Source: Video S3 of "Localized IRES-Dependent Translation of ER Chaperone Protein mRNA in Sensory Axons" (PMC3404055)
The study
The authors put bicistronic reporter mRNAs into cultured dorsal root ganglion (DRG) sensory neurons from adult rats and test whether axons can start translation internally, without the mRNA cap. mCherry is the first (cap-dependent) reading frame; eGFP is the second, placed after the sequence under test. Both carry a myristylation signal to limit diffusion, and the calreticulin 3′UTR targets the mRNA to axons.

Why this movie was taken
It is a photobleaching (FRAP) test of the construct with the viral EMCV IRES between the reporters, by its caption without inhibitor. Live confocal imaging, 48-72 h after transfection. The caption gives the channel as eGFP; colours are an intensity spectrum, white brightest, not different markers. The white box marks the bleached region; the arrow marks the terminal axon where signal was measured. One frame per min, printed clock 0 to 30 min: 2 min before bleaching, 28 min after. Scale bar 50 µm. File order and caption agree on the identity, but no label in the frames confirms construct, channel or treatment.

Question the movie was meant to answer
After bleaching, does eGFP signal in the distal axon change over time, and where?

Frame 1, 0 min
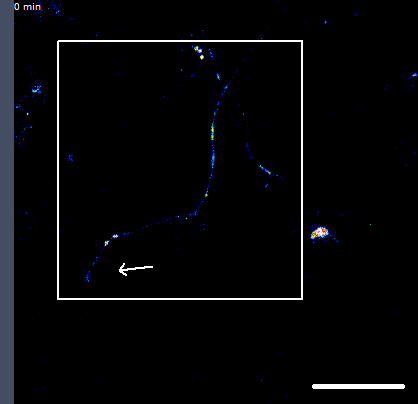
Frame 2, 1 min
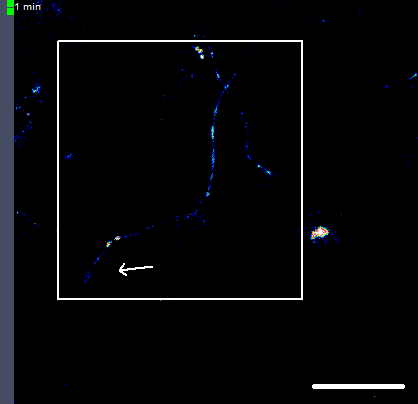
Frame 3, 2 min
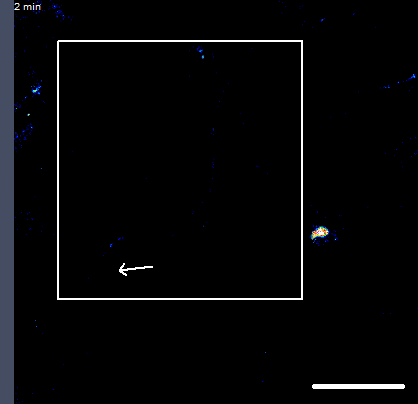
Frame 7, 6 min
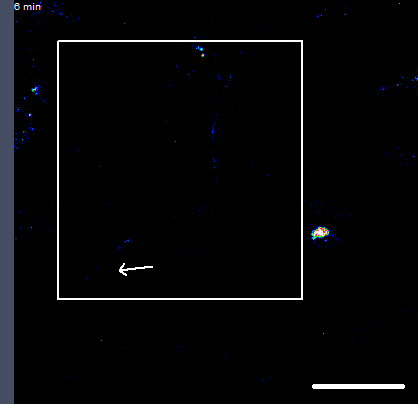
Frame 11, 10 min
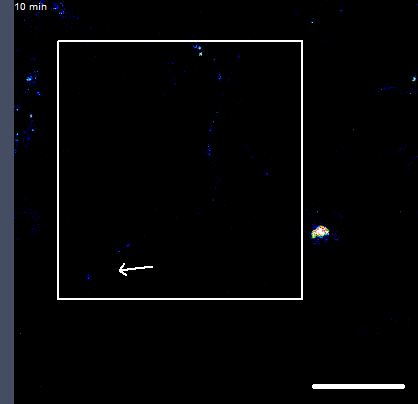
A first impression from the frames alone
The terminal's high percentage recovery may reflect its dim baseline; the distinctive feature may be its delay. Seen: the recovered terminal patch and the recovered mid-shaft dots reach similar low display levels, although the mid-shaft and puncta were far brighter before bleaching. The terminal thus recovers more than half of its start and the mid-shaft about a tenth, while absolute returned signal per spot looks comparable. The times differ: the mid-shaft returns within about a minute and plateaus, the terminal becomes convincing only at about 11 to 14 min. Inference: normalising to the starting level may exaggerate terminal specificity, whereas the delay is harder to explain by fast dark-state reversal and better fits maturation, synthesis or delivery. The display threshold hides part of the dim signal, so this is not a measurement.

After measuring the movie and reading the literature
Axon tip visibly gains more; delay remains unproven
In this one axon the tip regains more visible reporter signal per micrometre after bleaching than the shaft does, so a dim start does not explain its high percentage, while its apparent delay cannot be separated from a display that hides weak signal.

The first reader suspected that the terminal's high percentage arises because it started dim, and that its distinctive feature is a delay. The first idea fails. The second cannot be decided: there are no raw images, I did not fit a lagged model, and no axon was imaged with and without inhibitor.

The movie is painted with a 16-step colour table whose lowest step is black. Inverted, it gives approximate intensities, blind below about 16 of 255. I followed the moving axon with traced paths.

The percentages hold. The last 8 µm returns to about 60-68% of its visible start before reaching the box edge; mid-shaft ends at 14%. But absolute gains differ: 56 units/µm at the tip against 7 at mid-shaft. The tip's width-summed baseline is only about 20% lower. This meets the reader's own refutation test. The size of the contrast depends on the comparison: bins at 32-40 and about 120 µm back gain about 39 and 32 against the tip's 59, and the floor hides shaft signal too. Over the paper's 50 µm, two puncta that do not recover hold 73% of the baseline and pull recovery to about 18%.

The visible onset is 6-9 min. Dimming the tip's own pre-bleach pixels below the floor hides it until about 30% recovery. A no-lag rise of 10% per minute roughly reproduces the jump, but this was the fastest rate tried, assumes 85% true recovery, and underpredicts frames 10 and 13. Compaction or an arriving punctum must contribute, since recovered pixels outshine the originals. S5's tip rises early, S1 tip C lags, and the paper's mean curve shows no lag.

Across movies, the last 24 µm gains more than 32-80 µm back in 5 of 5 uninhibited terminals. Against a strict tip effect, the outermost 8 µm is the highest bin in only 3 of 5; two S1 tips retract and have higher-gaining bins behind them. With anisomycin the outermost 8 µm gains 0-4 units/µm in 4 of 4 terminals, while the shaft of S4 axon 2 still recovers. Local synthesis or retention fits, but is inference: three terminals share one movie, S1 and S2 show mCherry, and treated cells differ in shape.

In the passages and FRAP figures opened, the paper plots only normalised terminal signal. Inhibitor-sensitive growth-cone and axon recovery is already published. What remains is a modest spatial detail needing raw files.

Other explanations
1. Normalisation to a dim baseline makes the advantage (first reader). About 5%. For: tip pixels are dimmer than shaft or puncta pixels before bleaching. Against: more raw gain per µm than 32-80 µm back in 5 of 5 uninhibited terminals; width-summed baselines differ by about 20% in the main axon; over the paper's 50 µm the bright puncta lower the percentage.

2. A true delay (maturation, synthesis or delivery). About 30%; not excluded. For: steep rise, high cap and rate needed by the no-lag model, S1 tip C also lags. Against: the floor alone gives a similar curve; S5's tip rises within the first minutes; the paper's mean curve rises by 2 min.

3. Delivery of bleach-spared puncta or vesicles into the tip. About 25% as contributor. For: recovered peak brighter than before. Against: 8-20 µm stays near 3 units/µm while the tip climbs to 60; transit within one minute is invisible at this frame rate.

4. Growth-cone compaction or focus lifting hidden signal over the floor. About 40% as contributor. For: the tip goes from spread patch to compact spot and advances about 20 px. Against: it would not explain the dark anisomycin tips, but those are different cells and S6 retracts, so the comparison is weak.

5. Reversible eGFP dark states. About 5% for the tip: seconds-scale; could feed the shaft's first-minute rise.

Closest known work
Nearest: PMC3404055 (source; passages opened). Same movies, inhibitor-sensitive terminal recovery. Left over: only the tip-versus-shaft comparison in displayed units.

PMC13440112 (passages opened): myr-Dendra reporters bleached in hippocampal growth cones recover at 20-40 min and anisomycin blocks it. Same: growth-cone recovery attributed to local synthesis. Differs: cell type and reporter; no shaft comparison in the passages read.

PMC6105716 (passages opened): axonal FRAP of myristoylated reporters in DRG neurons, inhibitor-sensitive. Same assay. Differs: stress-granule question; no tip profile in the passages read.

PMC4169462 (passages opened): GFP photoswitching distorts FRAP over seconds. Bears on the early shaft return only.

PMC5563073 and PMC5428787 (not opened; search abstracts only): axonal translation hotspots and growth-cone synthesis sites. Same kind of spatial claim, other methods.

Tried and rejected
- Baseline normalisation as cause of the excess: rejected by raw gain per µm.
- Laser or focus step at bleaching: rejected, debris constant.
- Fixed regions: rejected because the axon straightens and the tip advances about 20 px. Frames 27-31 at the tip are unreliable (masked box outline).
- 'The tip is always the highest bin': rejected, 3 of 5 uninhibited terminals.
- 'Eight-fold excess' as a general figure: rejected; it applies to one shaft stretch of one axon in display units, and falls to about 1.5-2 against the best bins.
- Second axon's end in the main movie: a wide region goes from about 3,650 to 110 to about 1,700 units; too mixed to use.
- Not run: fitted time constants, a lagged versus no-lag model comparison, correlation of recovered fraction with baseline across axons.

